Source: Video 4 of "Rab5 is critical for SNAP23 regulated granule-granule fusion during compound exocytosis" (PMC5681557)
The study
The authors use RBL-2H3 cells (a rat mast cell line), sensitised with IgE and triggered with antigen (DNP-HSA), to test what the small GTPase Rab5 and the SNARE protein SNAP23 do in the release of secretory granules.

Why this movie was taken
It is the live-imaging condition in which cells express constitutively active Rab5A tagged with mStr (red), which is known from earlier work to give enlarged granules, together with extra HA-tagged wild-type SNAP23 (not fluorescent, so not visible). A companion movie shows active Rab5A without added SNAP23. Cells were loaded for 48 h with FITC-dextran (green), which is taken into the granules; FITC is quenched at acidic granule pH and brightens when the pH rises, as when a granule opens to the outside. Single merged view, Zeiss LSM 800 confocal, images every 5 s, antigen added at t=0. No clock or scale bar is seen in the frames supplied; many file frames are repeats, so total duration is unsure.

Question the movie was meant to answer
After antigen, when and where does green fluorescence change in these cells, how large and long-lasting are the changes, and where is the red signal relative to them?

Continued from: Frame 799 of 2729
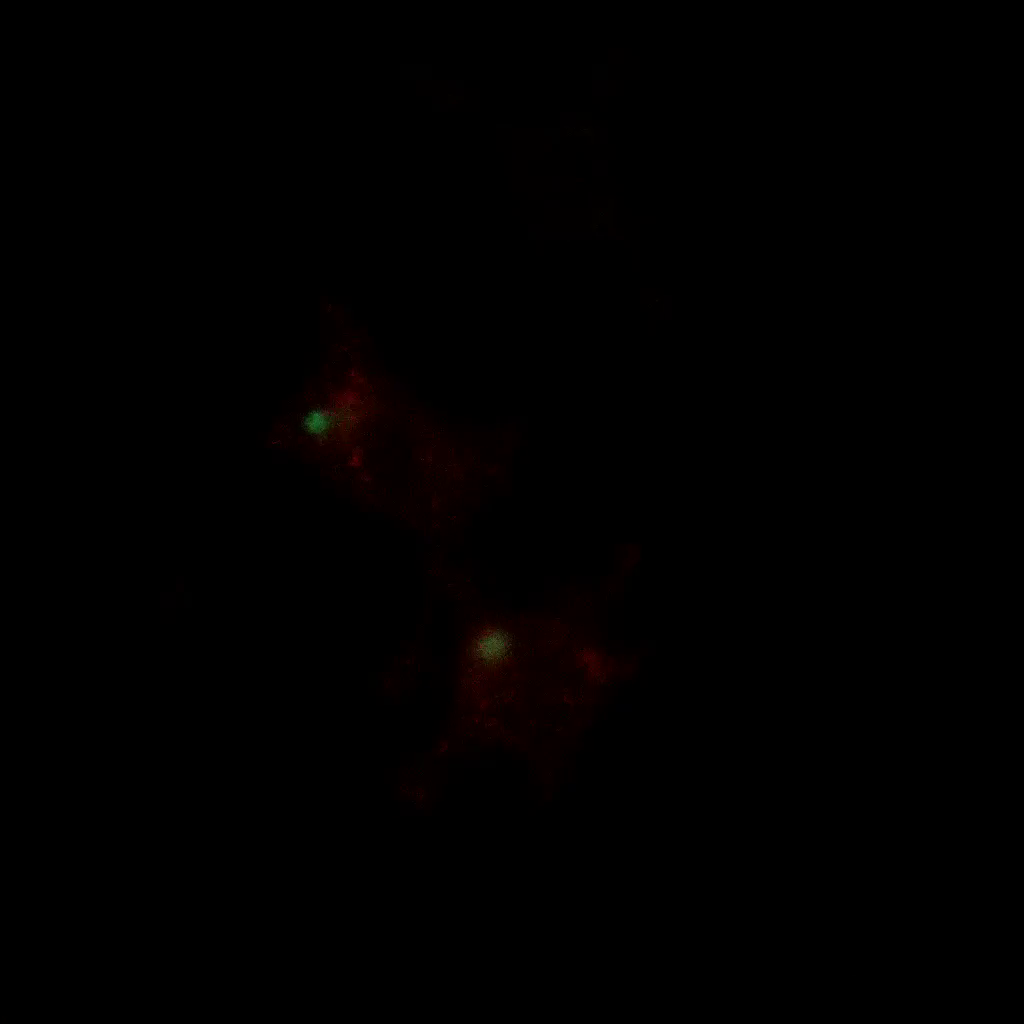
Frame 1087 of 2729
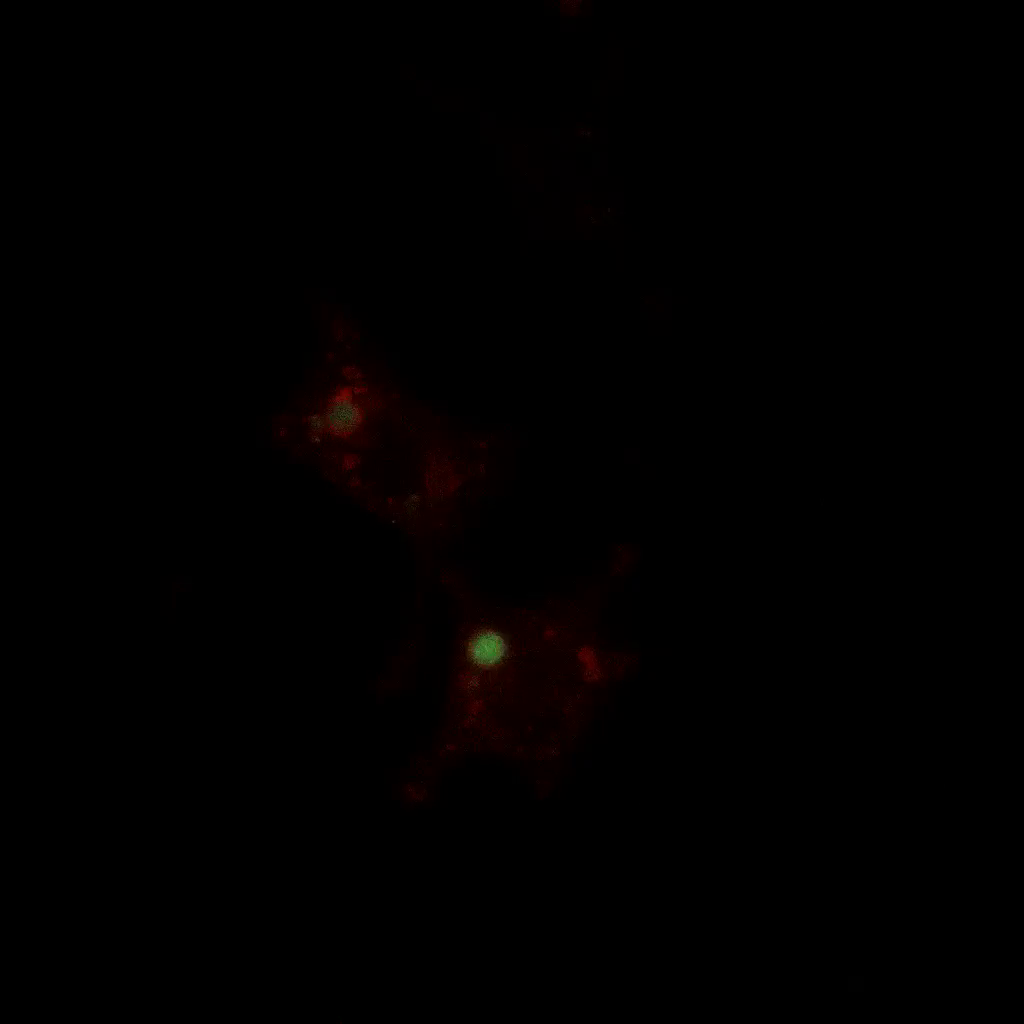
The upper mast cell keeps discharging granules through a few favoured sites rather than all at once, and the lower cell adds brief events of its own. The upper cell's end granule goes dark, far beyond the dimming both cells share, so this loss is probably real dextran release or reacidification. The margin beside the nucleus, near the site of earlier flashes, then lights at least four times, each time fading over several steps to a trace. Between the last two, a smaller body lights at the end site, dims and stays as a faint remnant. Such repeats could be new granules arriving at a fusion-competent patch, or one granule whose pore reopens.

At the lower cell's margin, a small spot without a Rab5A rim flashes and loses most of its FITC almost at once, as expected of a small granule opening. The marginal spot seen earlier relights faintly twice.

The upper cell's Rab5A-ringed compartment keeps its FITC through both end-site events, so it still shows no discharge into them.

The lower cell's large compartment ends much brighter but only back at its level before the focal slip, so refocusing explains most of the gain. Its Rab5A rim remains weak, probably because the section still misses its middle.

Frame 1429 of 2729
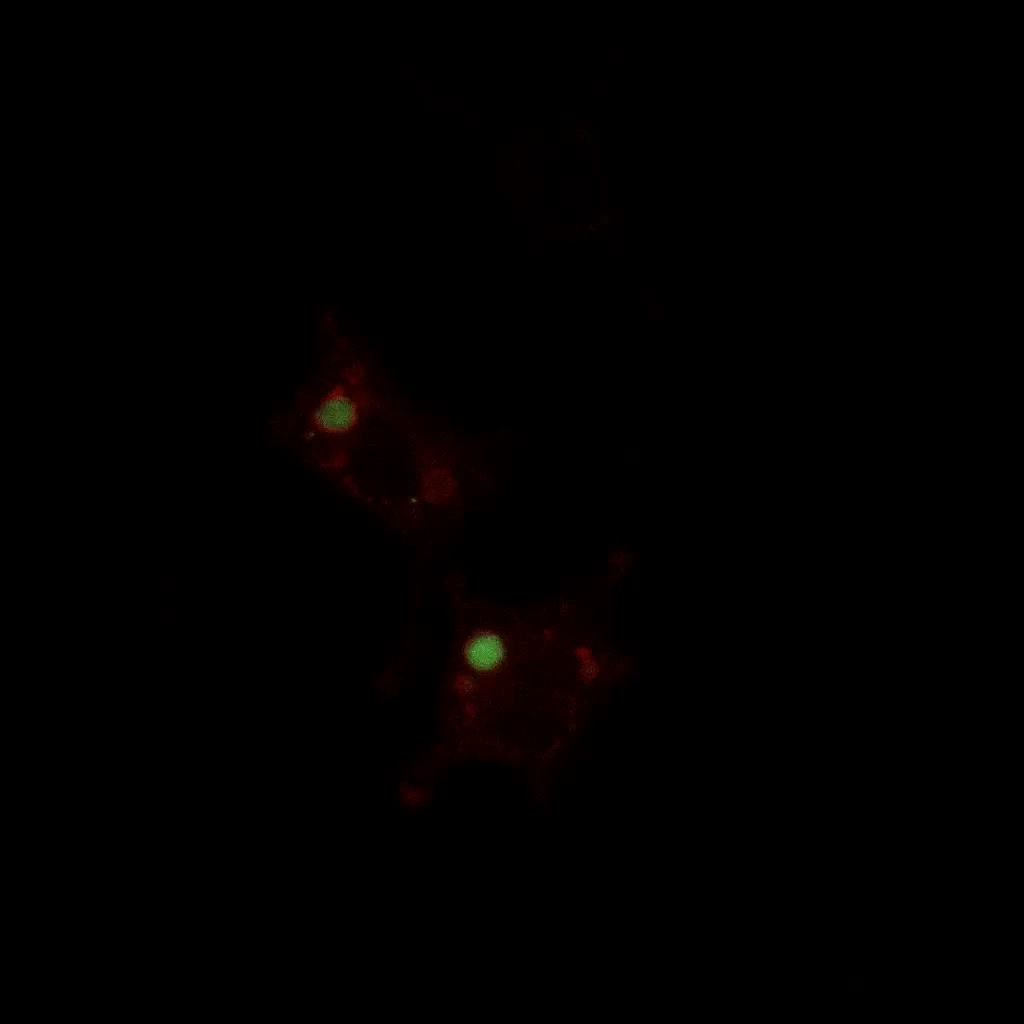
The upper mast cell now shows two granule behaviours side by side: repeated brief discharge at its margin and fusion between granules inside. Beside the nucleus, a body without a clear Rab5A rim lights abruptly and fades over several steps four times, after a weaker start, with the large compartments lit throughout. Its size and place hardly change and the third flash matches the first, so one granule that reopens and reacidifies while keeping most of its dextran fits well; equal-sized newcomers remain possible. A small FITC speck persists beside it.

At the cell's end, a small FITC body touching the Rab5A-ringed compartment merges with it late in the interval: two discs join into a pear shape, then round up into one lumen within a Rab5A border. This looks like homotypic granule fusion, the process through which active Rab5 is thought to enlarge granules in these cells (PMC12141310). The small body lies where the end site last lit, so it may be that granule, still holding dextran. FITC in the merged compartment keeps rising, so its pH has probably risen too.

Another large, round Rab5A-outlined compartment, near the nucleus, stays free of FITC, so it is either still acidic or lacks dextran. The lower cell's compartment remains full, without discharge.

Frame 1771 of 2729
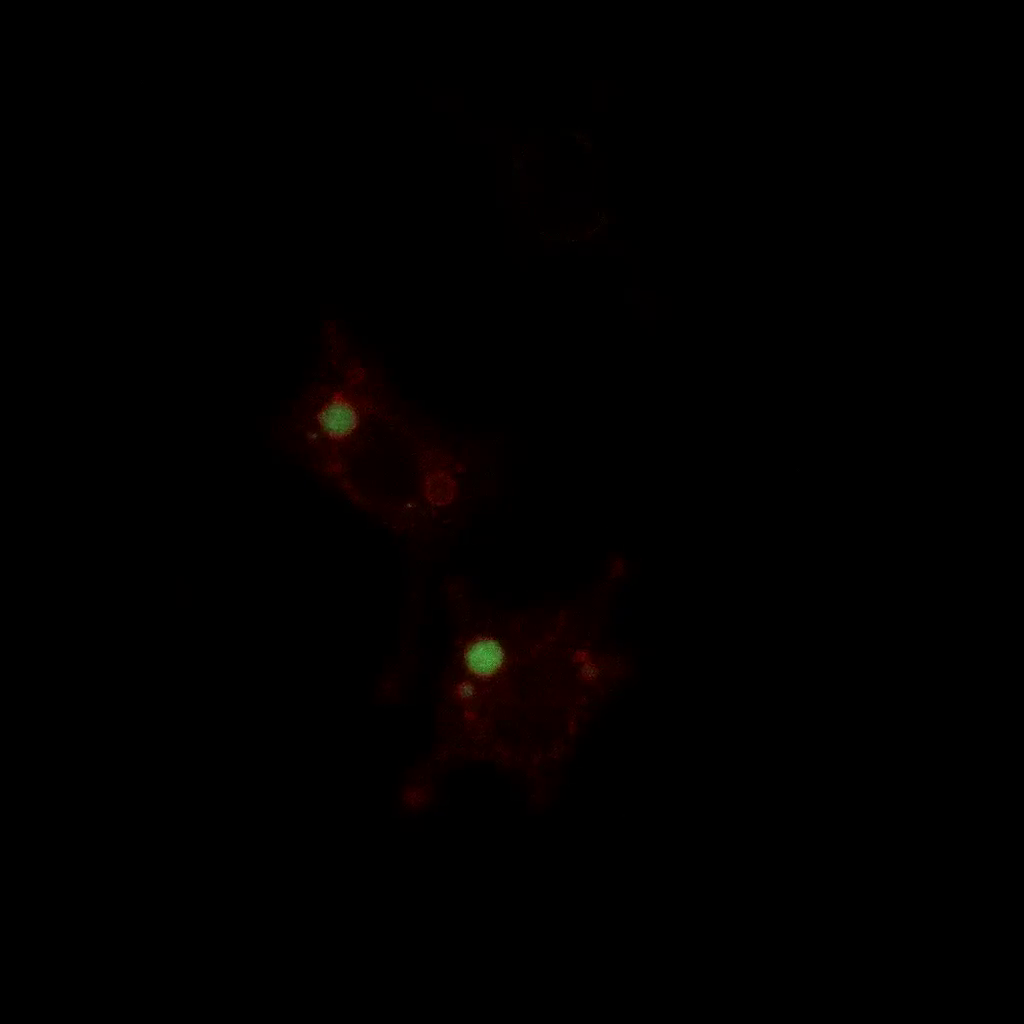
The upper mast cell uses its margin beside the nucleus twice more, but these discharges are weaker. A broad, dim FITC body without a Rab5A rim appears next to the persistent speck, fades over several steps, returns at the same size and fades again while nearby structures hold steady. The site then stays dark for the rest of the interval. One granule reopening with less dextran each time would fit, as would poorly loaded newcomers or openings partly out of the focal plane. The speck outlasts both events, so it may be dextran trapped at the release site.

The upper cell's merged, Rab5A-ringed compartment gains about a third more FITC, then slips back a little, so it kept alkalinising after the fusion without emptying.

In the lower cell, a small Rab5A-bordered compartment beneath the large one gains FITC gradually and keeps it. This looks like slow alkalinisation rather than a sudden fusion-pore opening, though leakage from its neighbour cannot be excluded; the two remain visibly separate. The large compartment stays full.

The upper cell's other Rab5A-ringed compartment shows a clearer outline but no FITC, so Rab5A on the membrane alone does not predict a pH rise.

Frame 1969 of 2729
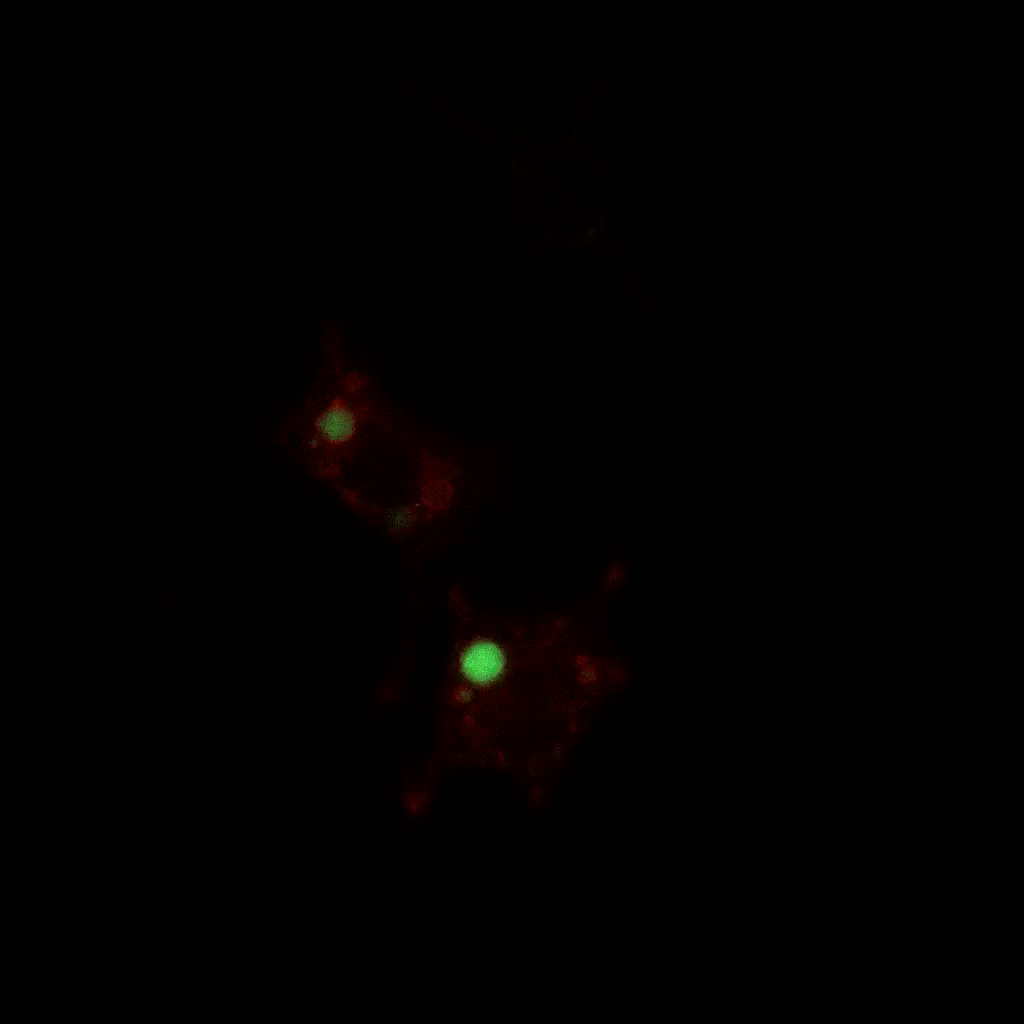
The lower mast cell's large compartment has probably just opened to the outside, or lost its remaining acidity some other way. Its FITC declines slightly, as does the upper cell's filled compartment, then near the end rises by about half over a few successive steps while the lit body widens by almost a fifth. The small compartment below it and the upper cell's filled compartment barely change during the rise, which argues against refocusing. The rise shows that much of its dextran was still quenched, weakening my earlier idea of a lasting open pore, unless that pore had since closed. The widening, measured at half-brightness, is probably real. It may be swelling, which in other mast cells follows fusion-pore opening; another alkaline granule joining from outside the plane could also widen it. The dextran has not yet dispersed.

The upper cell relights its release site beside the nucleus and keeps it partly lit. A dim body without a Rab5A rim returns beside the speck, weakens and recovers three times before going fully dark, and is still present at the end. Recovery at one place and size favours a single reopening granule, but new arrivals remain possible. The Rab5A-ringed compartment nearby stays free of FITC.

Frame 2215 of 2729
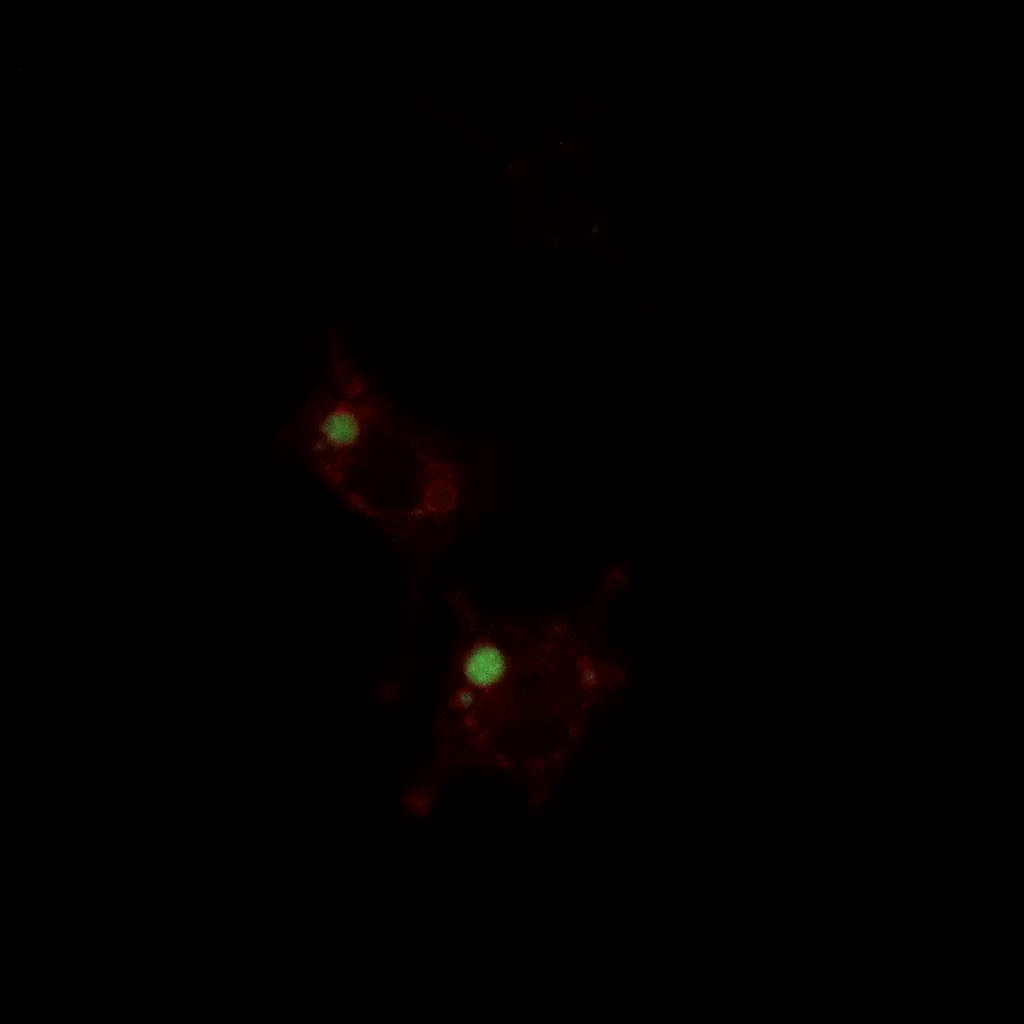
The lower mast cell's large compartment holds its raised pH for a little over half this interval, then loses part of its FITC over successive steps, so whatever opened it was probably temporary or narrow. It stays strongly lit as its lit body narrows, ending close to its brightness before the jump but still slightly wider. Full fusion with free dextran escape now looks less likely than a transient pore that closed and let the proton pump start reacidifying, or slow leakage of some dextran. The narrowing is probably real volume loss that only partly reverses the earlier widening.

The upper cell's dim body beside the nucleus outlasts its previous appearances, then fades shortly before. A small focus shift could contribute to both losses, but the upper cell's filled compartment and the lower cell's small one stay lit, arguing against it as the main cause.

The upper cell's other Rab5A-ringed compartment keeps its outline and remains without FITC, so the neighbouring event did not visibly spread into it.

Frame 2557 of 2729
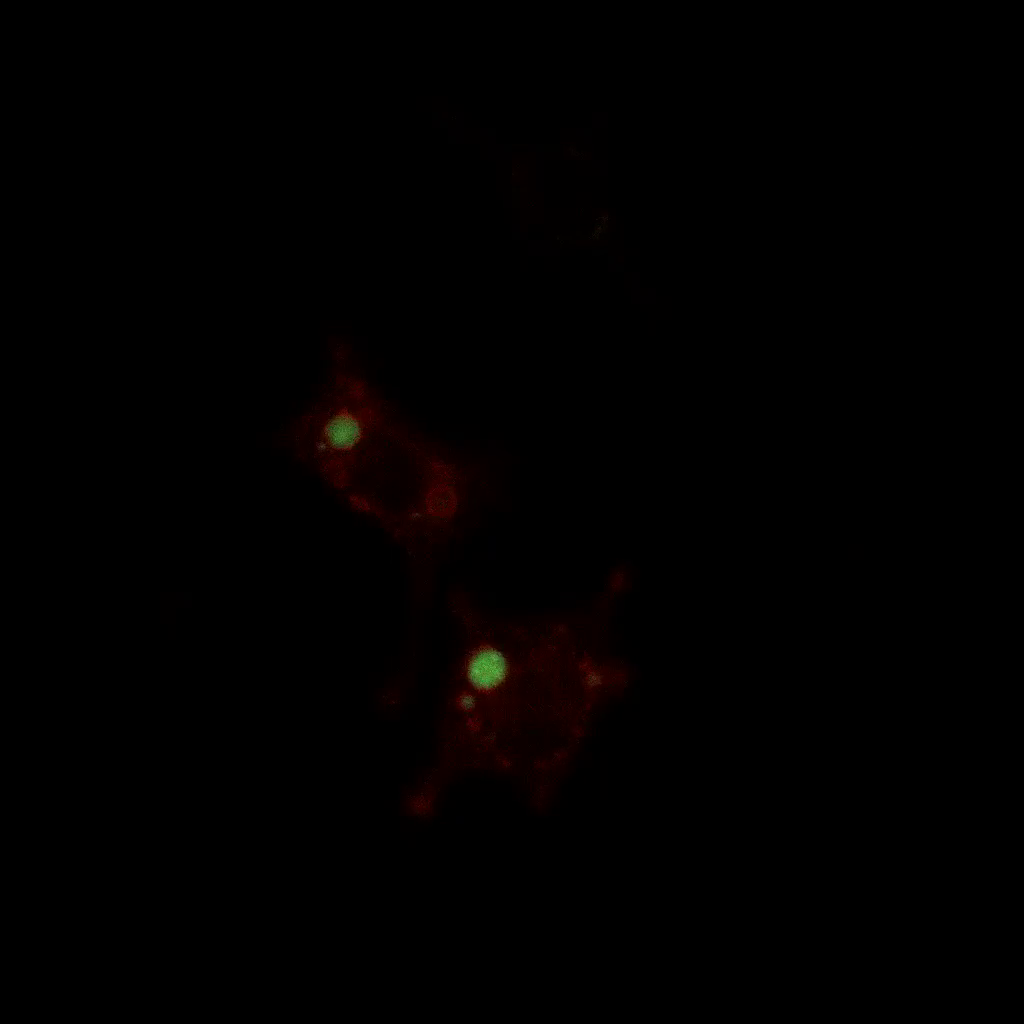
Both mast cells keep their large compartments alkalinised and full of dextran, while the upper cell's release site goes on firing weakly. The lower cell's compartment stops losing FITC: after a brief dip shared with the upper cell's filled compartment, probably a focus wobble, it holds steady or slightly brighter at about the same size. Continuous reacidification or steady leakage now looks less likely than my last note suggested. The compartment may have resealed without regaining its acidity, or a narrow pore may pass protons but little dextran. The small compartment below it also keeps its FITC and remains separate.

Beside the upper cell's nucleus, the broad, dim body without a Rab5A rim returns three times, twice early and once past mid-interval, and fades within several steps each time. It appears from near darkness while the large compartments stay lit, so focus alone does not explain it. These returns are weaker than the earlier ones but similar in size, as expected if one granule reopens with little dextran left; the speck beside it persists between them. The neighbouring Rab5A-ringed compartment remains free of FITC, its outline wavering with focus.

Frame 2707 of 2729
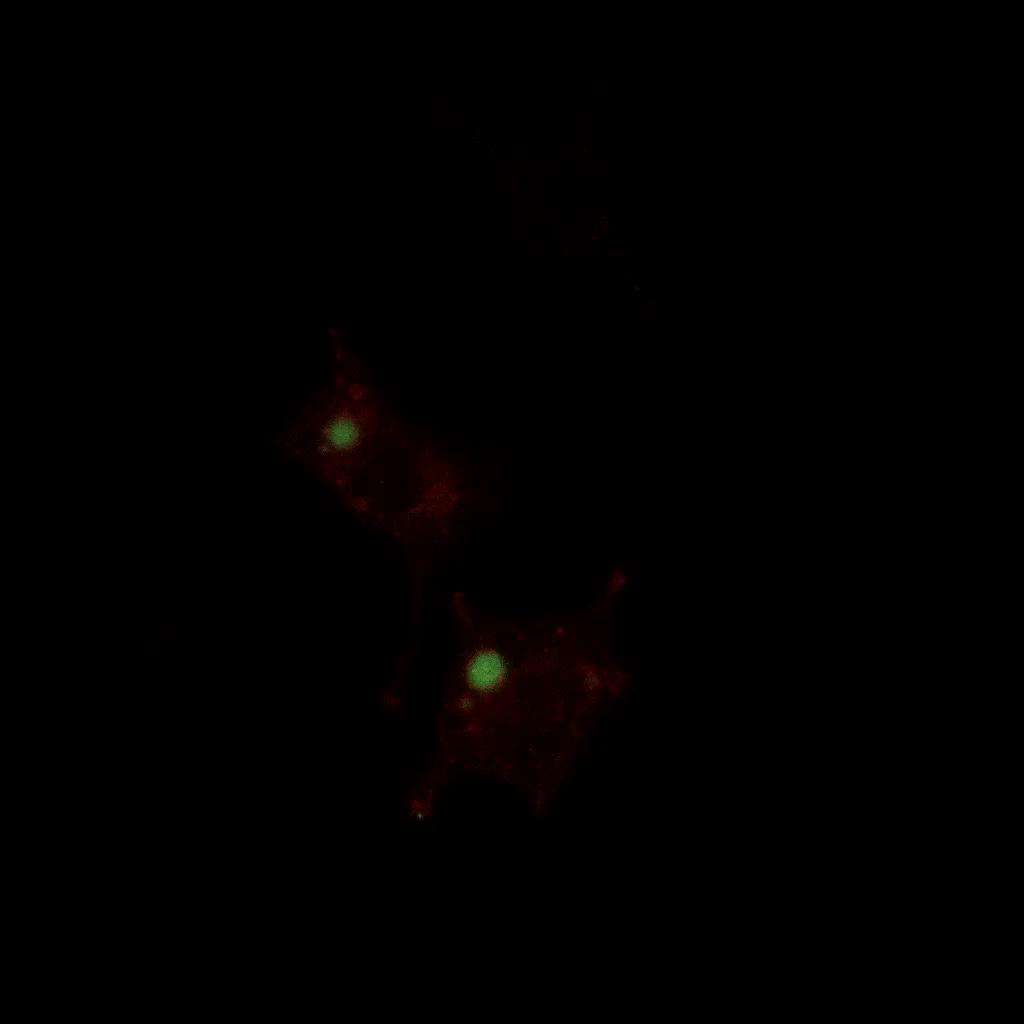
The upper mast cell ends as it has behaved for much of the movie, with another weak discharge at its release site beside the nucleus. A broad, dim FITC body without a Rab5A rim returns where the speck had been, lasts several steps, then fades almost completely while both large compartments stay bright. That fade is therefore probably dextran loss or reacidification. Repeated dim returns to one place suit a largely emptied granule whose pore reopens, though fresh granules with little dextran remain possible. The adjacent Rab5A-ringed compartment gains no FITC, so the event does not visibly spread into it.

The last step is probably another focus shift toward the substrate: thin processes sharpen, Rab5A outlines dissolve, and the FITC-filled compartments dim in both cells. I would not read this as a late discharge. Until then, the large compartments held their raised pH and dextran, so prolonged alkalinisation without visible emptying persists alongside small, transient marginal events.

